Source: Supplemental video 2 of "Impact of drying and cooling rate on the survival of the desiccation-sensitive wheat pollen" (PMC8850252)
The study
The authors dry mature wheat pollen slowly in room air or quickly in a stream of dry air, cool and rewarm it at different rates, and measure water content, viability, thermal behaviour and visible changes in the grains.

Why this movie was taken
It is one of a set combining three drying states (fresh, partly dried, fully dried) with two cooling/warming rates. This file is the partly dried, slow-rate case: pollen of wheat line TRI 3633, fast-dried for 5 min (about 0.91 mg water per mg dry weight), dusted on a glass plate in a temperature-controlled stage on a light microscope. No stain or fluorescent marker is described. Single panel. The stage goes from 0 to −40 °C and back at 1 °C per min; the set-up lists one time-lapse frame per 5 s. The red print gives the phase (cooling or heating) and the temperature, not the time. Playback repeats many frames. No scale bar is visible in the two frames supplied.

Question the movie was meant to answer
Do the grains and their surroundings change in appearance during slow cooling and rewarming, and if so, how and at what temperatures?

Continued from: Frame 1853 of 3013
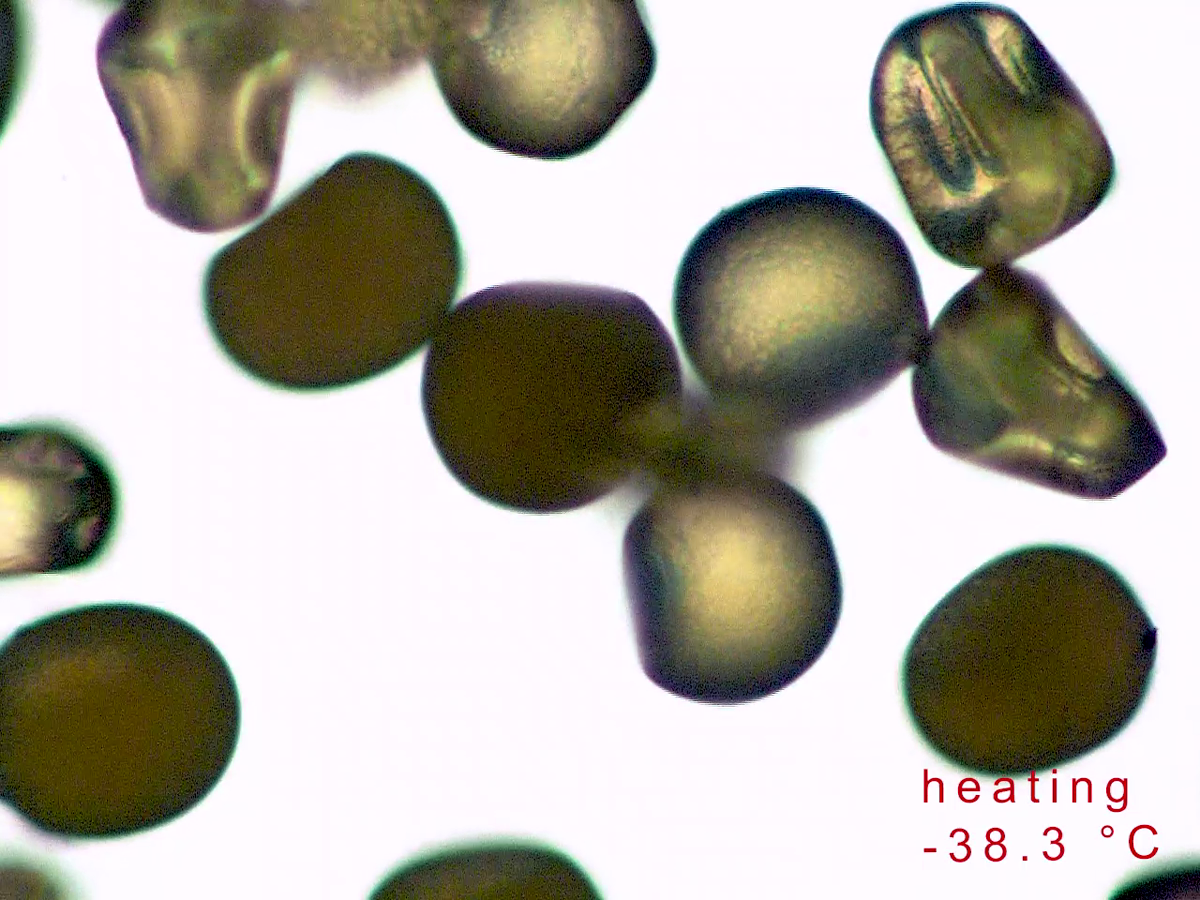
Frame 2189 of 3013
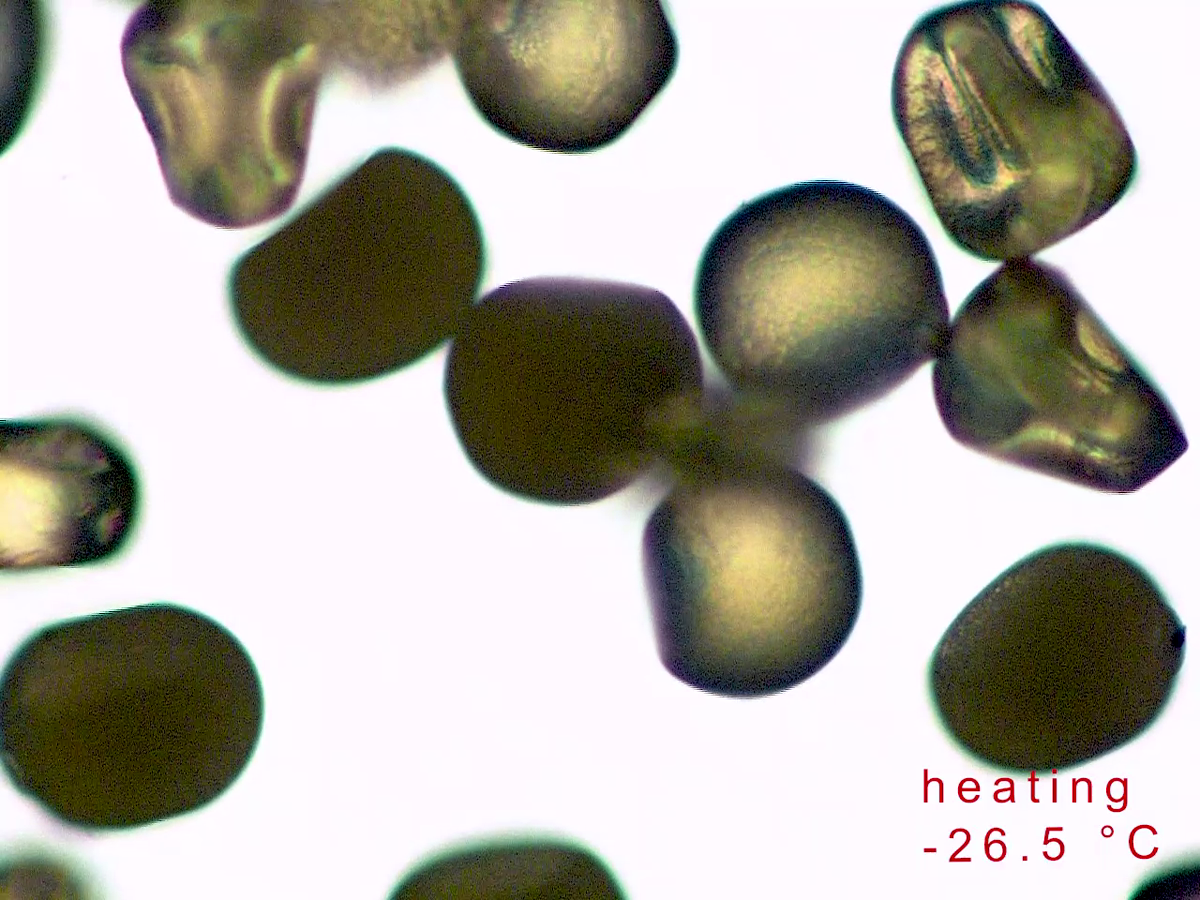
The four frozen grains keep their ice from −38.3 to −26.5 °C, about 12 minutes at the stated rate, and that ice is probably still reorganising. Their remaining brownish transmission fades gradually, mostly by about −32 °C, leaving the interiors more evenly dark. The bright plump and folded grains do not follow. Fine crystals may be recrystallising as the unfrozen solution becomes less viscous, though added freezing is also possible.

Some frozen grains now deform too. Above about −30 °C the first grain to freeze develops a flattened top, and the flat-faced grain's face looks straighter. Water vapour escaping from the ice as vapour pressure rises could let the wall sag, and crystal rearrangement could contribute.

No bright plump grain darkens on warming. Viscous trapped water might have crystallised here as it became mobile, so this favours little freezable water in those grains, without proving it. The absence of clearing places melting higher.

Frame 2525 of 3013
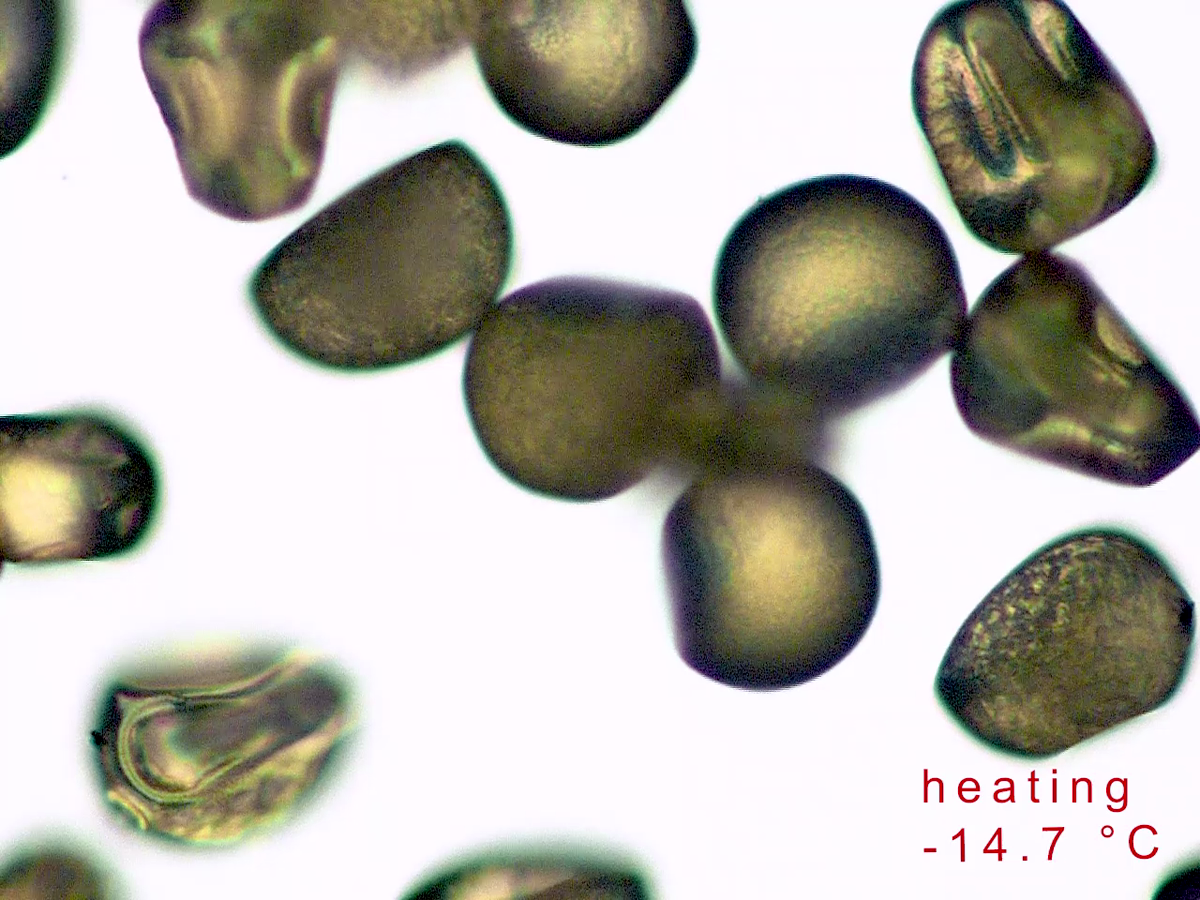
The frozen grains are probably losing ice, and much of its water with it, between −26.5 and −14.7 °C, about 12 minutes at the stated rate. The first to freeze pales and turns speckled at its edge near −23 °C, then collapses between −20.6 and −18.7 °C into a translucent, folded body that changes little afterward. The frozen grain cut off by the field edge clears over −22 to −15 °C, with a facet spreading across it. The isolated grain's speckling spreads inward as its outline draws in, the flat-faced grain sinks to a half-moon, and the faceted grain pales gradually, largely keeping its outline; these three are still partly dark.

Clearing supports the darkening having been ice. Melting alone should not shrink a grain, so sublimation, or melting with evaporation, probably contributes. The bright plump grains only dent slightly further in the same air; either ice damaged the frozen grains' membranes and exposed their water, or the bright grains hold less of it.

The collapsed grain resembles the original folded ones, which favours over-drying over abortion as their origin, without settling it. Its collapse suggests severe injury, but viability is not measured here.

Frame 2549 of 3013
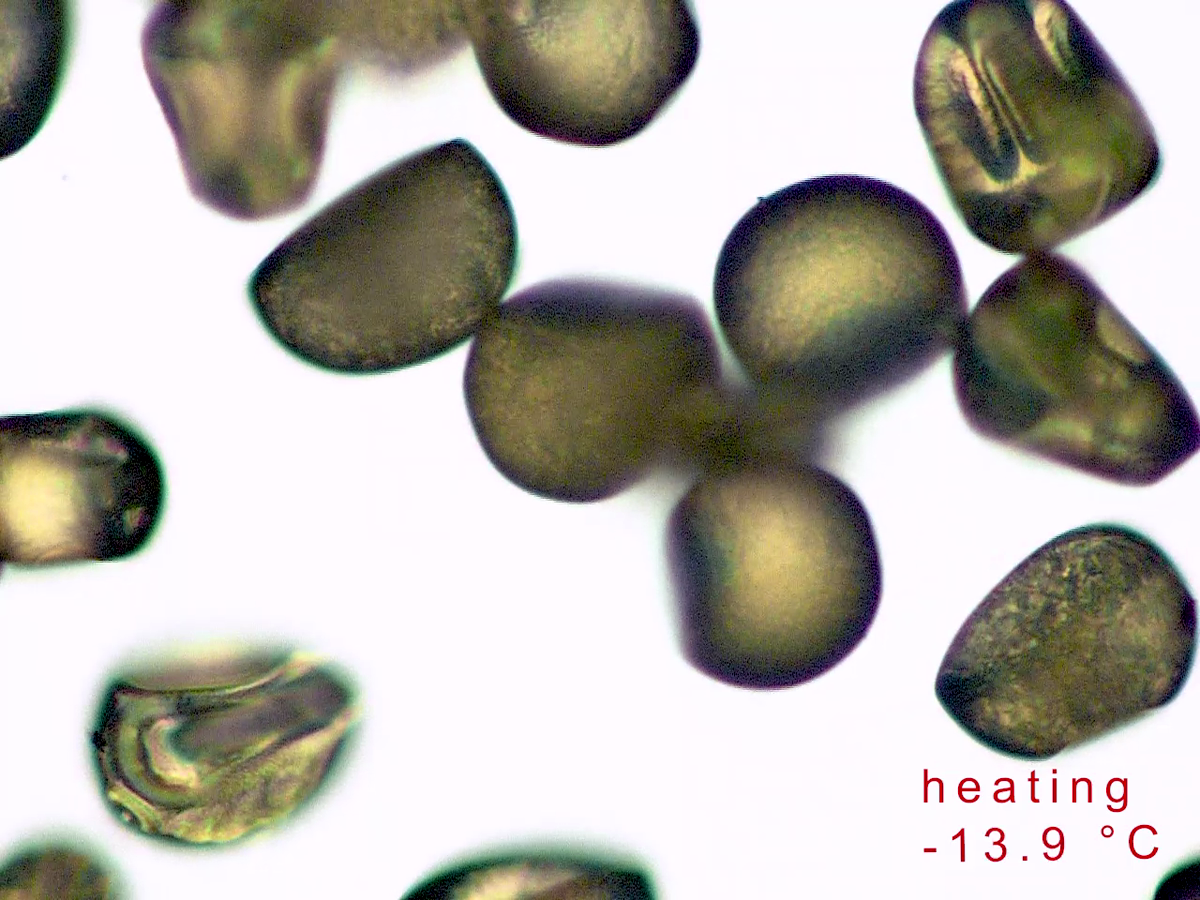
The grains show no clear biological change as they warm from −14.7 to −13.9 °C, about 48 seconds at the stated rate. The flat-faced frozen grain keeps its half-moon shape and dull centre, the faceted grain stays brownish and nearly round, and the bright plump grains keep their pale centres. No grain collapses or newly darkens.

The isolated grain's speckles look more evenly spread, but edges and wall creases change abruptly in all kinds of grain between −14.3 and −14.1 °C, which indicates refocusing. Its new texture therefore cannot be read as further ice loss.

Shape loss is thus slow or paused here, unlike the rapid collapse near −20 °C. Some ice may persist in the duller grains, or they may already hold concentrated solution between starch granules; the remaining darkness cannot separate these. The bright grains' stable outlines still suggest that they retain or lose water differently from the frozen ones.

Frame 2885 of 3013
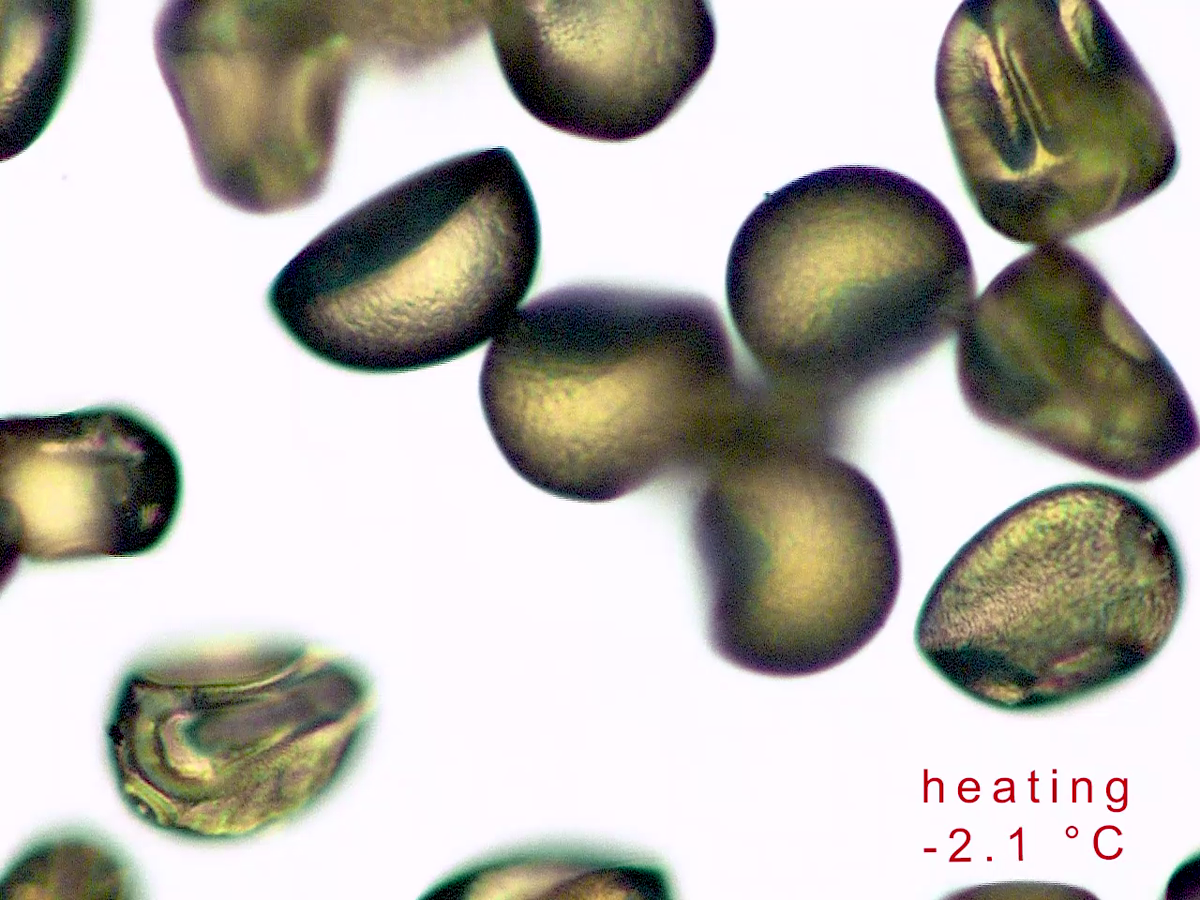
The ice remaining in three frozen grains probably melts, mostly between −12.0 and −8.0 °C. The faceted and flat-faced grains lose their dark haze and regain pale, finely wrinkled interiors, while the isolated grain's coarse speckling gives way to finer texture and a crease. The faceted grain clears with little outline change, as melting predicts. Clearing near −10 °C points to strongly concentrated sap, and freezing at −32 to −34 °C implies roughly 20 °C of supercooling, less certain because water was probably lost in between.

The faceted grain now resembles the never-darkened plump grains, so normal appearance cannot show that membranes survived.

From about −8 °C the grains probably resume drying. The flat-faced grain's face caves steadily into a shaded hollow, and the indented grain, which never darkened, dents further, though the air is still well below freezing. The isolated grain meanwhile creeps toward the folded grain, by about a fifth of its own diameter since −14 °C. Near −3 °C its crease fades, a hollow appears at its edge, and a ringed structure, probably its pore, turns into view. It is therefore probably rolling as its uneven collapse shifts its balance.

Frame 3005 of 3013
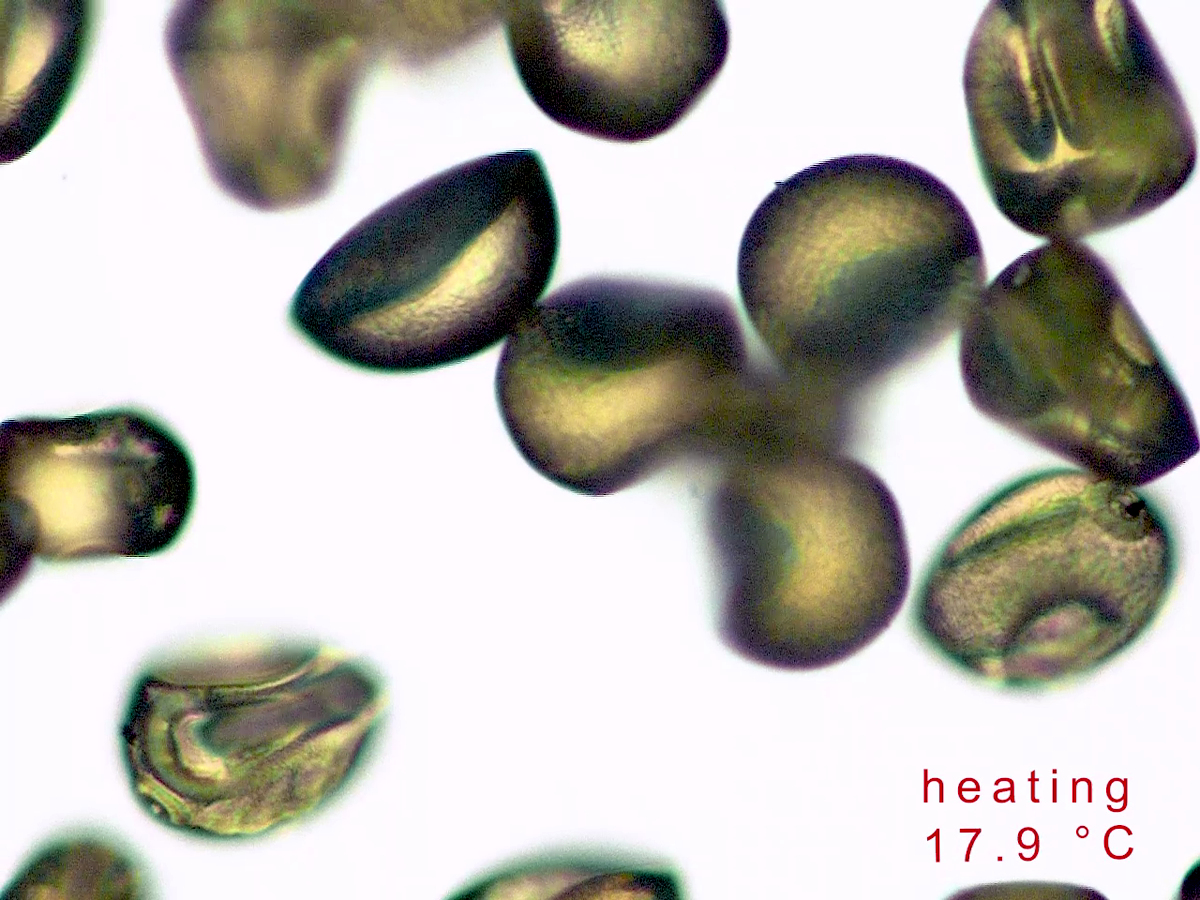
The grains keep drying as the stage warms from −2.1 to 17.9 °C, and evaporation probably speeds up above 0 °C. The flat-faced grain's face deepens into a hollow, and the shaded facet of its faceted neighbour spreads. Two grains that never darkened, the round one and the indented one, also deepen their dents. The changes are gradual, with no step at 0 °C, as expected if rising vapour pressure draws water out and the wall buckles inward. Warming now seems several times faster than the programmed rate, so this may take only minutes.

The isolated grain keeps creeping at a steady pace until it meets the folded grain near −0.6 °C, and then moves little, while its ringed pore stays in view and the hollow on its opposite side widens. Slow rolling that ends at contact, together with continued buckling, explains this better than a sudden push.

The never-darkened grains' dents suggest they kept some water through the cold, so escaping visible freezing did not mean being fully dry. No grain visibly bursts, but membrane integrity and viability remain unknown.

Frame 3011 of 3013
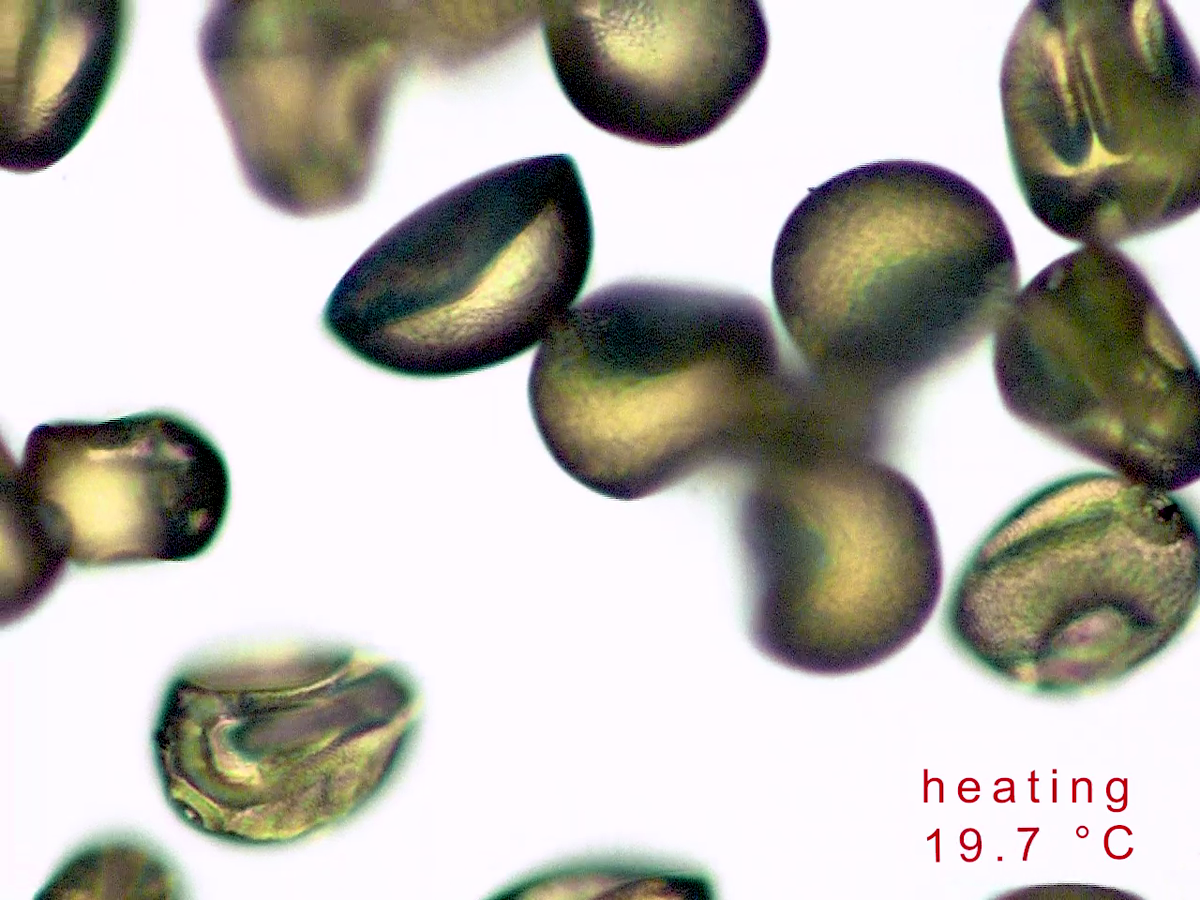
The grains show no further response as the stage warms from 17.9 to 19.7 °C. The hollows and facets of both the once-frozen and never-darkened grains hold their shape, and the folded grains keep their creases. All grains shift together by about the same amount, so none has moved by itself. Evaporation probably continues, but too little water leaves over this short interval to buckle the walls visibly. How short it is remains uncertain: the faster warming I inferred earlier could instead reflect skipped frames.

No grain swells back, which fits a lack of liquid to take up, and no tube emerges from the pore of the isolated grain, as expected without a stigma or medium. The grains therefore end the cycle with lasting deformation, while the darkening from probable ice has cleared. Because the faceted grain froze yet now resembles its never-darkened neighbours, final appearance is a poor guide to survival; a viability or germination test would be needed.

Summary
Mature wheat pollen grains act here as separate, air-surrounded water compartments, so each must nucleate its own ice. As the stage cooled from 3.0 to about −31 °C (some 33 min below 2 °C), plump grains flattened and dimpled gradually, probably by evaporation, without visible freezing. Their water probably supercooled: four of seven plump grains darkened abruptly, one at about −31.5 °C and three between −32.3 and −33.8 °C, and an eighth, cut off by the field edge, changed alike at −32 °C. Internal ice is the likely cause. Three never darkened, even during the hold at −40 °C, probably about 6 min because part of it seems cut. The folded grains did not respond.

The frozen grains kept dimming from their first freezing until about −30 °C on rewarming. About 20 min into warming, one collapsed between −20.6 and −18.7 °C and the edge grain cleared by −15 °C. The other three lost shape or paled, then cleared mostly between −12 and −8 °C (28–32 min). Dents in both once-frozen and never-darkened grains deepened from about −8 °C to 19.7 °C, which fits resumed drying.

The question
The grains change, but no frost or liquid appears on the glass around them. Cooling brings gradual denting (frames 359–1421), then abrupt darkening of individual grains from −31.5 to −33.8 °C (1433–1535), followed by slow dimming through the hold (1541–1847) and early warming (2189). Warming collapses one grain near −20 °C (2525), clears the rest by −8 °C (2885) and leaves lasting dents (3011).

The movie answers clearly when appearance changes, but only partly what the changes mean. Darkening followed by clearing strongly suggests freezing and melting, and sudden darkening marks freezing in other organisms (PMC4000207), yet ice is not identified directly here. The companion slow-rate movies fit: most fresh grains darken near these temperatures and some grow crystals on their surfaces, whereas the fully dried grains are all folded and I saw none darken. Seven or eight grains cannot give a reliable frozen fraction, and survival is not shown. Drying on the stage, focus shifts and cut footage also limit small shape and time readings.

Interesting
1. *Grains from one drying treatment split into freezers and non-freezers.* Water content or nucleators may differ between grains, so the mean of 0.91 mg/mg could hide two populations. I am confident of the split but not its cause. Single-grain Raman measurement of water, repeated freezing of the same grains and single-grain germination would test it.

2. *Frozen grains darken for many minutes after nucleation.* The fading starts at once and continues at constant −40 °C. Ice may be recrystallising, or leftover water freezing; gas pockets or cracks could also scatter light. The darkening is fairly certain, its mechanism is not. Cryo-SEM or cryo-Raman at successive hold times would help, as would comparing different hold lengths.

3. *The first grain to freeze collapsed most, while the last kept its outline best.* Wetter grains might freeze earlier and lose more water, or ice might damage their membranes more. With so few grains this is only a hint. Many grains could be tracked for freezing temperature, volume loss and membrane staining, in dry and humid stage air.

